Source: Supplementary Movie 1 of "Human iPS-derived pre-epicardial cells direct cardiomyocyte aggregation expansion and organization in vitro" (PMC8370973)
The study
The authors differentiate human induced pluripotent stem cells (BJ-RiPS line) into lateral plate mesoderm, then into cardiomyocytes or pre-epicardial cells (an early form of epicardial cells), and test how the two cell types affect each other in culture.

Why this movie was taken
Here both cell types are made together in a single 2D culture, by adding BMP4, retinoic acid and VEGF to the cardiomyocyte protocol after Wnt inhibition. The movie shows this living culture after 10 days of co-differentiation. Single panel, green fluorescence only: Venus, a fluorescent protein introduced into the stem cells by lentivirus. The authors describe the Venus-expressing cells as cardiomyocytes; the text does not say whether the pre-epicardial cells here also carry Venus. Venus is a label, not a calcium or voltage sensor. No electrical pacing is mentioned for this movie. Frame interval and scale are not given; many of the 128 frames are repeats (about 31 distinct).

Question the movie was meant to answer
How are the Venus-expressing cells arranged in the co-differentiation culture, and do they move, where, and with what timing?

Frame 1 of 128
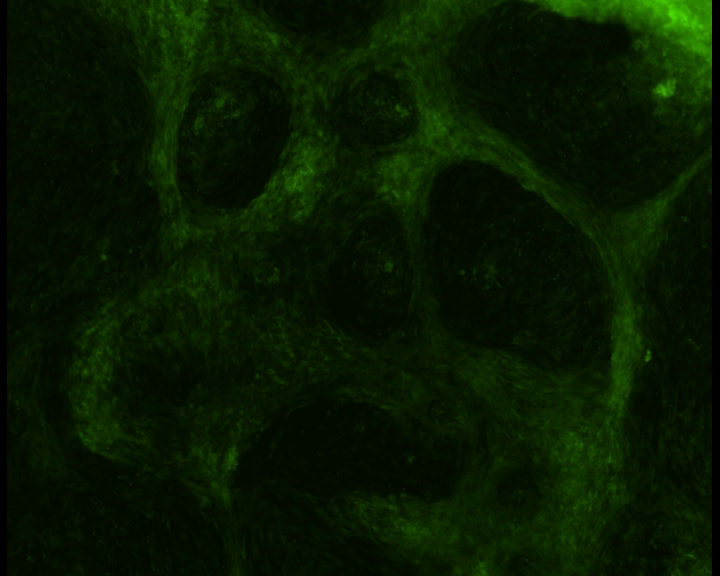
After 10 days of co-differentiation, the Venus-expressing cells, described by the authors as cardiomyocytes, have assembled into a connected network of cords and broader sheets. The cords curve around rounded territories of much weaker Venus signal and meet at thickened junctions. Within the narrow cords, fine streaks run lengthwise, so the cells are probably elongated and aligned along lines of tension. Venus brightness reports reporter level and tissue thickness together, so the brightest mass, which continues beyond the edge of view, may be piled-up cells as much as high expression.

The dim territories are not empty: they hold faint texture and a few brighter clusters. They could house pre-epicardial cells, which BMP4, retinoic acid and VEGF were added to induce from the shared lateral plate mesoderm, but Venus alone cannot identify them.

In cardiomyocytes generally, an action potential admits calcium, the sarcoplasmic reticulum releases more, and sarcomeres shorten; gap junctions pass excitation to neighbours, so a continuous strand can beat as one without pacing. The movie therefore tests whether this network moves, and whether its parts move together. One frame cannot show beating or its phase. Because Venus does not sense calcium or voltage, contraction must be read from tissue displacement, and weakly labelled regions may simply be pulled by their neighbours.

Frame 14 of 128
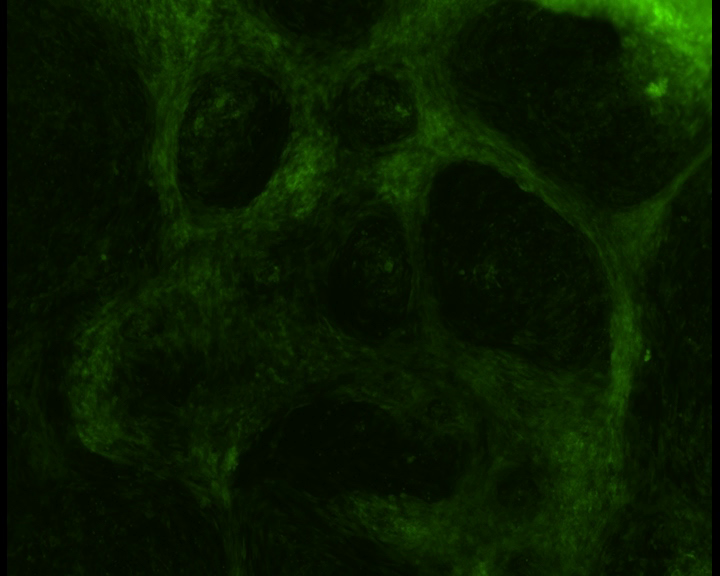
The Venus-bright mass at the edge of view makes a quick back-and-forth movement, most likely part of a spontaneous beat, and part of the network moves after it. The mass and the bright cluster beside it first shift outward, away from the network, while the distant cords and sheets stay at rest. They then swing back inward past their starting positions, and now the cords and central sheet nearer the mass are displaced too, roughly a tenth as far. The sheets farthest from the mass have hardly moved. Cell migration would not reverse so abruptly, and stage drift would not spare the dim territories.

The outward pull reaches the cluster, more weakly the thin side strand, and slightly the Y-shaped junction, so force passes through attachments and fades with distance. The network's later shift is different: cords on opposite sides of the central tissue move toward each other, as expected if their own cardiomyocytes shorten rather than being dragged one way by the mass.

A mass that moves first and a network that follows would fit excitation spreading from that side, although Venus does not report excitation. Which direction of the mass is active shortening remains unclear, since the mass extends out of view. One swing cannot establish a rhythm.

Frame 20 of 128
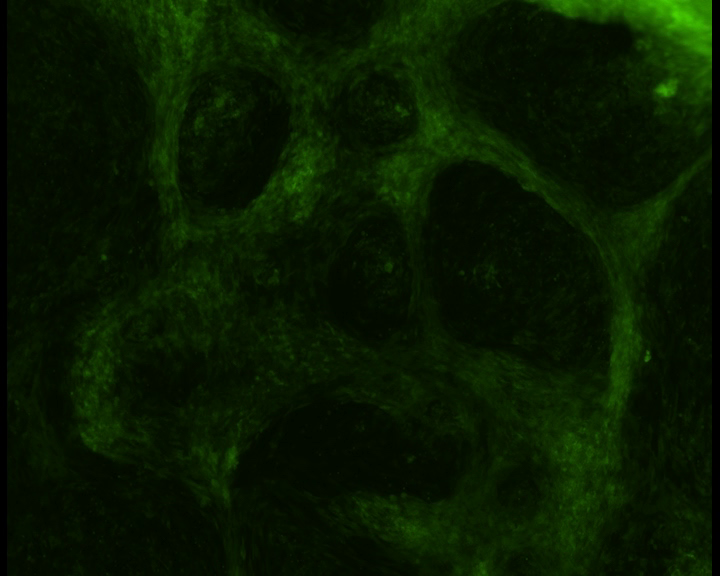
The beat now occupies the far part of the network: the sheets farthest from the mass, quiet at frame 14, are displaced, while the cords nearer the mass are returning toward their starting places. The flanks of the far tissue shift toward each other across the dim territory between them, and the sheet on the mass's side moves away from the mass. A pull from the mass would not do that, so these sheets are probably shortening themselves. Shift of movement from near cords to far sheets fits contraction spreading through the connected cardiomyocytes, with sparse sampling as the main caution.

The mass has meanwhile swung back outward, but only to about its frame 1 position. Its bright tissue and the faint patch move farther than the attached cluster, so the dim tissue between is stretched along a graded pull. Its margin bulges into the dark territory again while its side retreats, and its fine texture is smoother. Uneven shortening, a change in depth or motion during the exposure could each cause that.

The mass could be recoiling from its inward excursion or passing through toward another outward one. The cluster in the neighbouring dim territory stays still, so contractile displacement follows Venus-bright tissue. Repeated frames prevent a rate estimate.

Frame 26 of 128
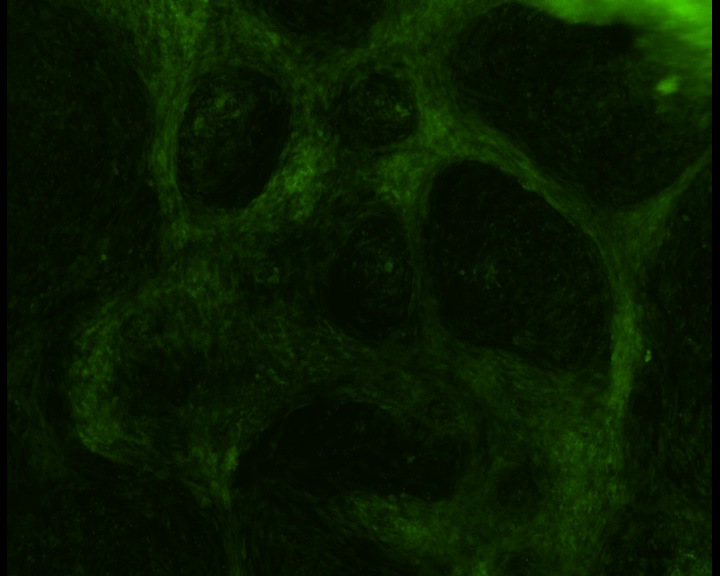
The distant network relaxes while the mass is in a fast phase of movement, so the two regions are not in step. The central and far sheets, displaced at frame 20, lie back at their starting positions. The mass's texture and the attached cluster are drawn into streaks running mostly toward and away from the network, while distant cords stay sharp, so this is local motion blur rather than focus loss. The streaks do not show direction, and I cannot tell active shortening from recoil in the mass.

The cluster shifts a short way, partly along the mass's outward path and partly sideways, as does tissue closer to the edge. The side strand and the Y-shaped junction at its base are tugged the same way, the junction less than the strand, so pull from the mass reaches this corner of the network and dies out beyond it. The long cord and the cluster in the neighbouring dim territory are at rest.

This is the same combination as in the first outward swing: the mass and its attachments move while the rest of the network is quiet. Passive pull from the mass is therefore a good explanation for the strand and junction, but a poor one for the earlier movement of the far sheets.

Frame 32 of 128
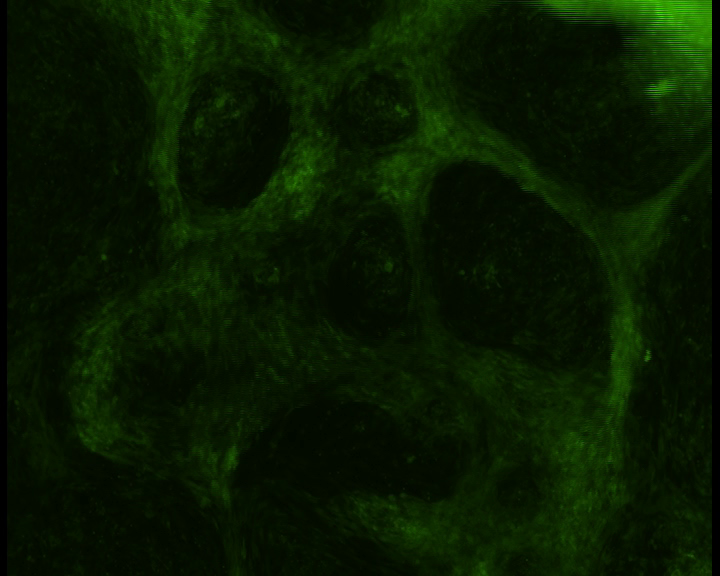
The mass swings back toward the network, and the network starts another excursion of its own. The bright cluster and dim tissue go with the mass. Frame 32 interleaves two moments, so the wide splitting of their image lines shows how far they moved between those moments, not how fast they moved within one. The side of the mass reaches into the dark territory again and its margin there pulls back, undoing the shape change seen at frame 20, as elastic tissue would.

Finer splitting in the long cord, the Y-shaped junction and tissue farther along the network shows that they also changed position between the two moments, having been at rest at frame 26. The side strand shifts more, toward the mass. The cluster in the neighbouring dim territory is unsplit, so stage vibration is unlikely.

As at frame 14, the near network is displaced when the mass lies inward, so the pairing has recurred. Shortening of the network's own cardiomyocytes is the likelier cause, because the much larger outward swings left distant cords still. Electrical coupling would link the two regions, but mechanical triggering or transmitted tension near the mass remains possible.

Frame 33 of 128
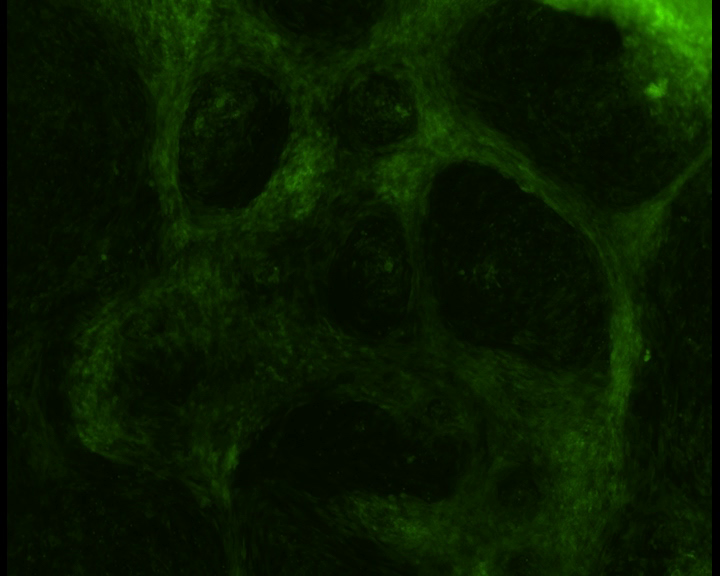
The mass is at the inward side of its excursion, and much of the network is displaced with it, so the Venus-bright tissue is probably in mid-contraction rather than resting between beats. The cords on opposite sides of the rounded territories are shifted toward one another, the central sheet is drawn toward the mass, and this time the movement reaches farther along the network than at frame 14. If successive beats are sampled at slightly different moments, this could be a later stage of the same spread. Human iPSC-cardiomyocyte sheets elsewhere can carry spontaneous excitation from one region across the sheet, although contraction may start at several sites (PMC7511828).

This frame shows the same moment as one of the two sets of lines at frame 32, so it adds no further movement, and the cluster's unchanged position is not evidence of a pause. The crisp texture of the mass does suggest that it is moving slowly here, perhaps near a turning point. The cluster in the neighbouring dim territory has kept its place, so the displacement still follows Venus-bright tissue.

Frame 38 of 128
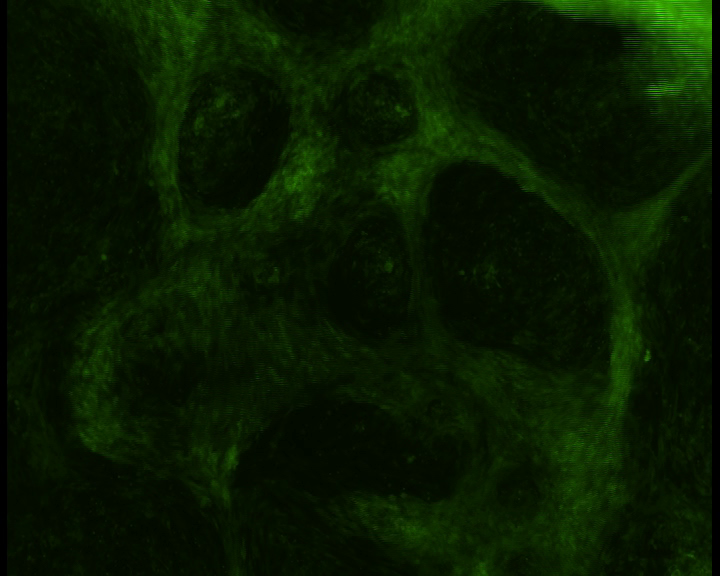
The mass swings outward again from the inward position, a repeat that supports spontaneous, repetitive contraction. The attached cluster appears twice in alternating image lines: one set matches its position at frame 33, while the other lies farther outward, away from the network. The surrounding dim tissue splits in the same way, so it still moves with the mass. The lines come from two separate moments, so they show the size of the swing but not its abruptness, and they cannot mark the inward position as relaxed. The network was displaced at that position, which argues against rest.

The cords and junction show fine splitting, and splitting also reaches broad sheets far from the mass, so the network's own excursion is changing stage at the same step. Clusters in the dim territories stay sharp, which rules out whole-stage movement. Recurrent motion along Venus-bright tissue, skipping the dim territories, favours cardiomyocytes shortening locally after linked electrical excitation over a pull from the mass alone. Tension could still be carried along the cords near the mass, and Venus cannot show the excitation itself.

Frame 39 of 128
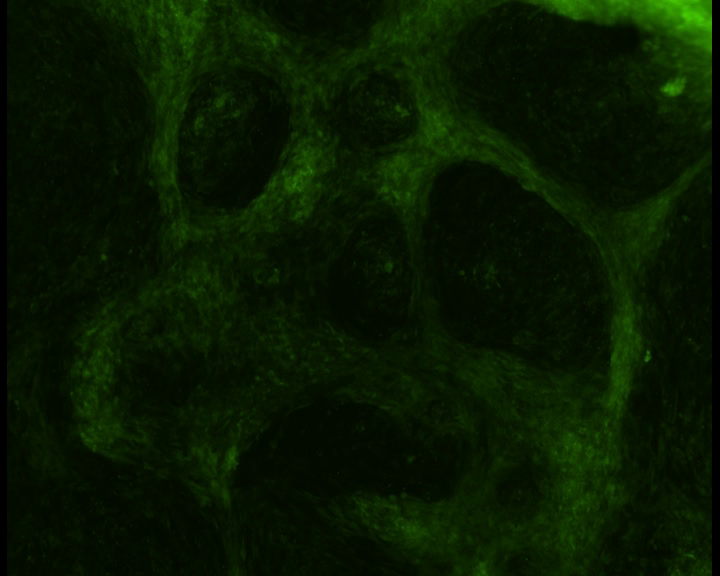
The network's contraction has passed to its far sheets while the mass lies outward. As at frame 20, the flanks of the far tissue are shifted toward each other across the dim territory between them, and cords nearer the mass are close to their starting places. The order near network, then far sheets has therefore appeared twice, with near-rest between. That fits contraction spreading away from the mass's side. The far sheet on the mass's side moves away from the mass even though the mass is pulled outward, so simple towing cannot explain it.

The mass has moved farther outward than at frame 20, uncovering the dark pocket as its side withdraws. The attached cluster sits where the outer set of its split lines lay at frame 38, because that set belongs to this same moment. The faint patch nearer the mass has moved outward as well, so the dim tissue is still being pulled along. Having gone outward, inward and outward again, the mass has completed a reversible cycle, as expected of unpaced beating.

The side strand and junction are tugged outward with the mass. Whether the mass is shortening or recoiling remains open, because its outward position coincides with a different stage of the network's motion from the first swing.

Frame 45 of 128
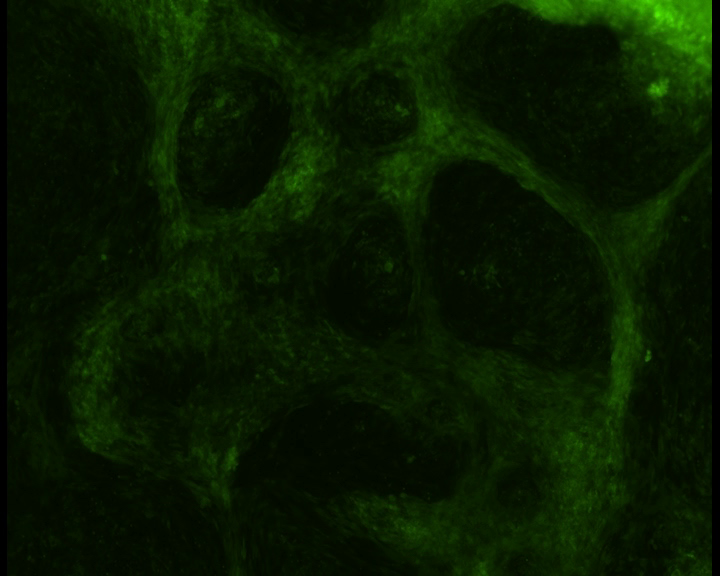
The far network relaxes as the mass swings back inward and the cords next to it begin to move. The central and far sheets, displaced at frame 39, are back in place, while the cords bordering the mass's territory and the small rounded territory beside it shift slightly. This looks like the start of another contraction that has so far involved only tissue close to the mass, which would fit activation entering the network from that side. A local tug by the inward-moving mass would look similar at this short range.

The side of the mass again fills part of the dark pocket exposed at frame 39. Bright tissue within it moves farthest, the faint patch beside it less, and the attached cluster less again, so the dim tissue deforms under a graded pull rather than sliding as a rigid sheet. The cluster, drawn out along the outward axis at frame 39, is more compact, and texture in the mass is crisper. Slower movement or a return to focus would both do this, so texture does not settle which direction is active.

The cluster in the neighbouring dim territory keeps its position.

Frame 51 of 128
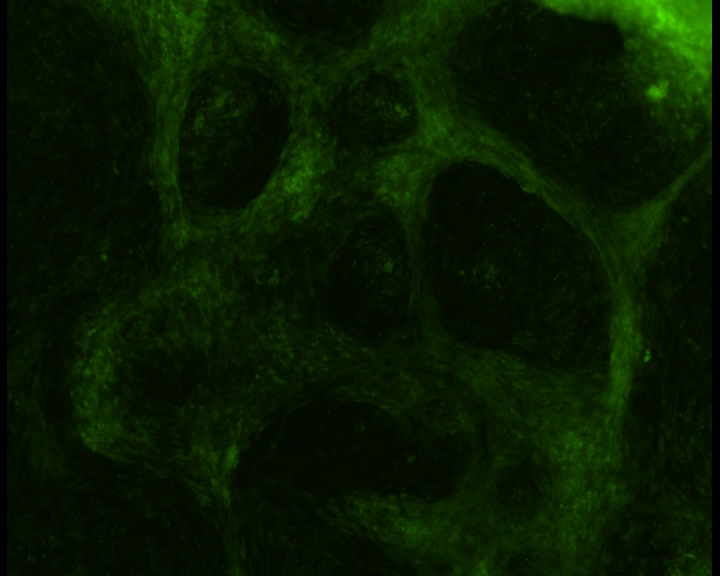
The contraction that was confined to the cords beside the mass at frame 45 now involves the whole Venus-bright network. Near cords, central sheet and the farthest sheets are all displaced, with opposite flanks of the rounded territories shifted toward each other. This is the broadest involvement so far, and it follows directly on the local start, as expected if excitation spreads through coupled cardiomyocytes. The cluster in the neighbouring dim territory stays put, and other dim tissue shifts only slightly, probably pulled by its borders.

The mass stays on the inward side but deforms, and its parts do not move as one. Its side and the faint patch withdraw a little from the dark pocket, while the attached cluster moves a short way toward the network and mostly along the pocket's side. These opposing shifts suggest shear or a slight twist, perhaps from differently oriented cardiomyocytes pulling against fixed attachments, or from the cluster lagging as it recoils. The cluster therefore does not simply follow the mass.

Texture in the mass and cluster softens without line splitting. A shift in depth or movement during the exposure could cause that, so the active phase of the mass remains uncertain.

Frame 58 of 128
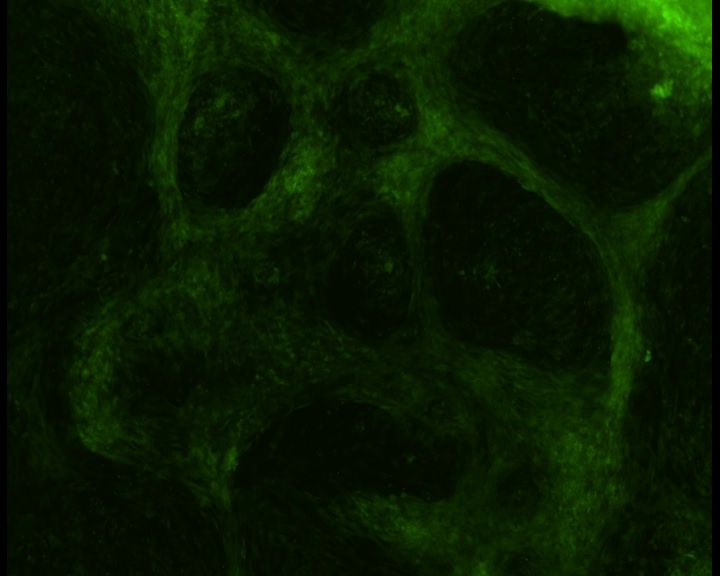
The network is relaxing, with its far sheets last. The cords nearer the mass and the Y-shaped junction have returned to their resting places, while the sheets farthest from the mass are still slightly displaced, flanks inward, in the same pattern as at frames 20 and 39 but weaker. Tissue that remains contracted after the cords between it and the mass have let go is unlikely to be held by a pull from the mass. The third excursion therefore ends far from the mass, as the earlier ones did.

The mass moves outward from its inward position but stops short of where it lay at frame 1, so this is a partial return rather than a full outward swing. Bright tissue, the faint patch beside the dark pocket and the attached cluster all shift the same way, so the opposing movements at frame 51 were probably a passing phase in which parts of the tissue lagged. Texture is crisp again, which fits slow settling.

The long cord and junction showed line splitting at the preceding step because frame 57 combines their contracted and relaxed positions. The neighbouring dim territory's cluster stays sharp throughout.

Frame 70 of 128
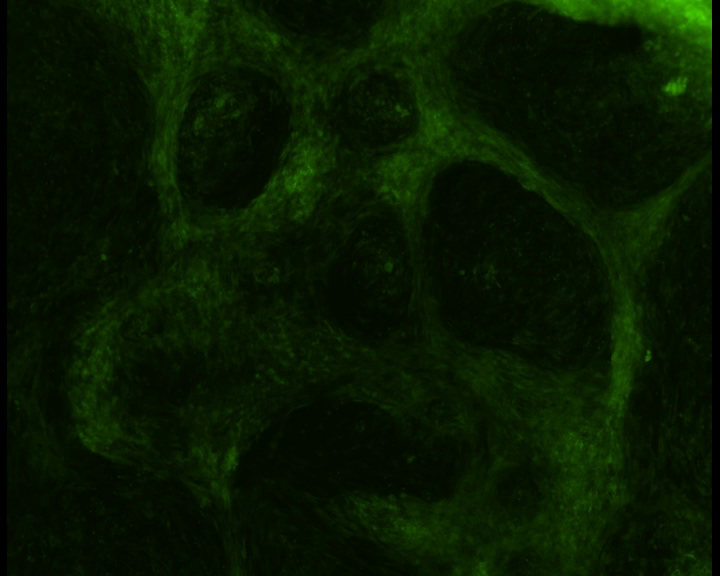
The tissue pauses, then the mass beats outward while the rest of the network stays relaxed. First the far sheets lose their remaining displacement and the mass and cluster creep back almost to their frame 1 positions, so around frame 64 the whole culture is near rest. Then the mass pulls strongly away from the network. A quiet interval followed by a swing fits a spontaneous beat, although repeated frames prevent timing it and a beat could have been missed.

Bright tissue in the mass moves farthest, while the cluster and the faint patch move less, so the dim tissue is stretched by a graded pull and the dark pocket widens. The side strand and the Y-shaped junction are tugged outward too, the junction least. The long cord and all sheets beyond it are still. This repeats the first outward swing closely, and it shows that even a very large pull does not travel passively to the distant network.

Because the swing starts from rest, outward movement may be the first active step, perhaps shortening of tissue beyond the edge of view. The smoother mass and drawn-out cluster could reflect motion during the exposure or loss of focus, so that remains probable at best.

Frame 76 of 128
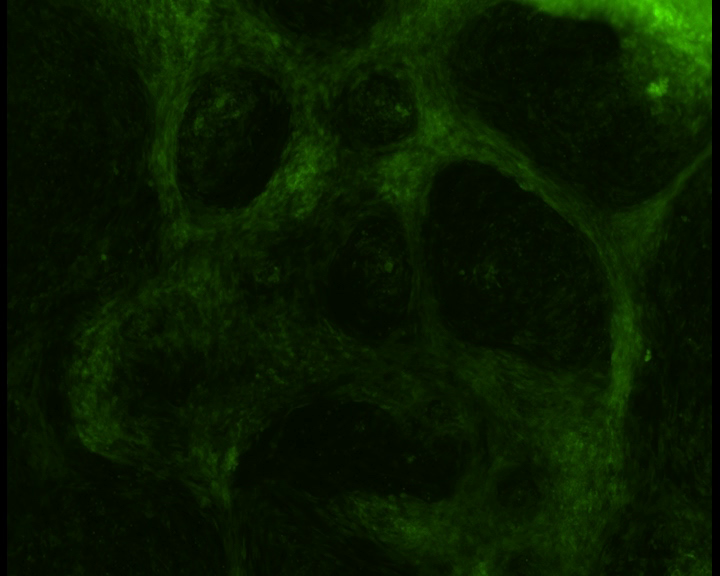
The mass recoils or is drawn strongly toward the network, and the near network is displaced at the same step, repeating the pairing of frames 14 and 33. Cords around the rounded territories nearest the mass shift toward one another, while the sheets farthest away are still at rest. Contraction has thus again appeared on the mass's side of the network first.

The side of the mass refills much of the dark pocket. Bright tissue within it travels farthest, followed by the faint patch and then the attached cluster, so the dim tissue unloads along the same gradient on which it was stretched, as an elastic attachment would. The cluster, drawn out at frame 70, has gathered into an irregular group with resolved texture. That fits unloading, although less motion blur would look similar.

The side strand looks narrower toward its outer end and meets the edge of view closer to the mass, and the junction at its base moves back inward a little. The strand may have thinned as it was straightened, or as its own cardiomyocytes relaxed. Since the junction gives way in each swing, it is a compliant attachment rather than a fixed anchor. The neighbouring dim territory's cluster holds position.

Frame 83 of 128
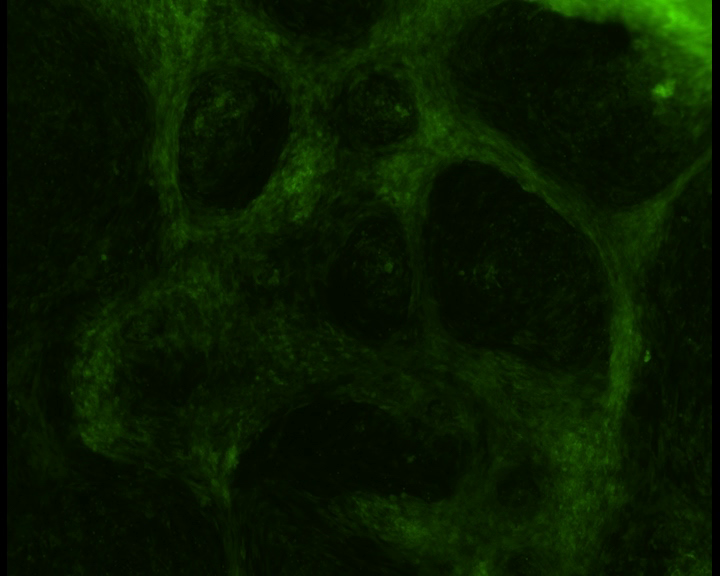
The contraction spreads to the far sheets: nearly the whole network is displaced, most strongly the tissue farthest from the mass, which was still at rest at frame 76. The far flanks move toward each other, with the sheet on the mass's side shifting away from the mass, as at frame 20. A near-to-far order has now recurred in several excursions, which favours contraction spreading through linked cardiomyocytes over towing by the mass. Venus cannot show the excitation itself.

The mass moves outward, but only back to about the position it held at rest around frame 64. Bright tissue and the faint patch beside the dark pocket travel about twice as far as the cluster, so the dim tissue is stretched along a graded pull while the pocket widens. Partway through, the cluster's alternating image lines span its old and new sites because frame 82 combines those two moments, so the swing's speed cannot be read from them.

Texture in the mass smooths out although the displacement is moderate. Motion during the exposure as the mass passes through this position is as likely as shortening out of focus. The neighbouring dim territory's cluster stays sharp and in place.

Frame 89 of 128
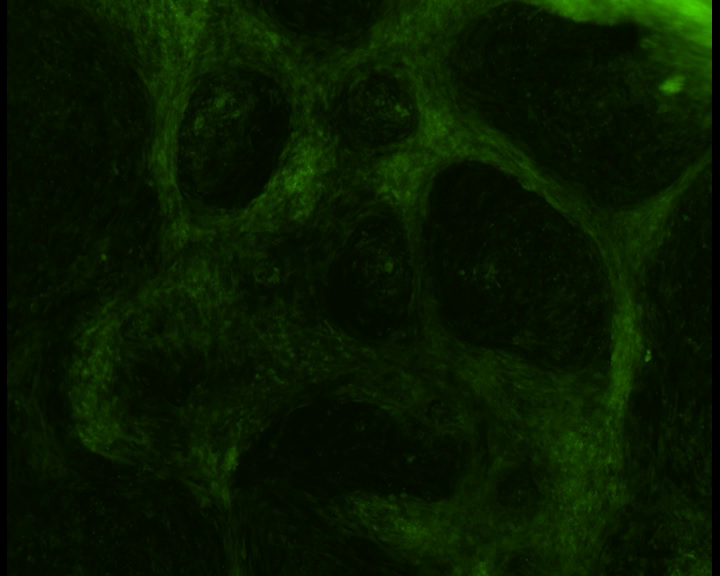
The network relaxes while the mass pulls farther away from it. The central and far sheets, displaced at frame 83, are back at their resting places, and the long cord is still. Only the tissue attached to the mass moves with it: the side strand and Y-shaped junction are drawn outward, the strand more than the junction. This is the arrangement of frames 26 and 70, so the mass's outward phase regularly coincides with a relaxed distant network. The two are linked in sequence but not in step.

The cluster and the faint patch travel outward by similar amounts. The cluster also moves toward the mass, bringing the two slightly closer together, so the dim tissue is probably being drawn toward a contractile region beyond the edge of view. The dark pocket widens and the mass's texture becomes streaky and smooth, as at frame 26, which fits rapid movement during the exposure, although tissue leaving focus could contribute.

Line splitting in the far sheets at the preceding step records their change from displaced to relaxed positions, so it should not be read as contraction against a fixed length. The neighbouring dim territory's cluster stays sharp.

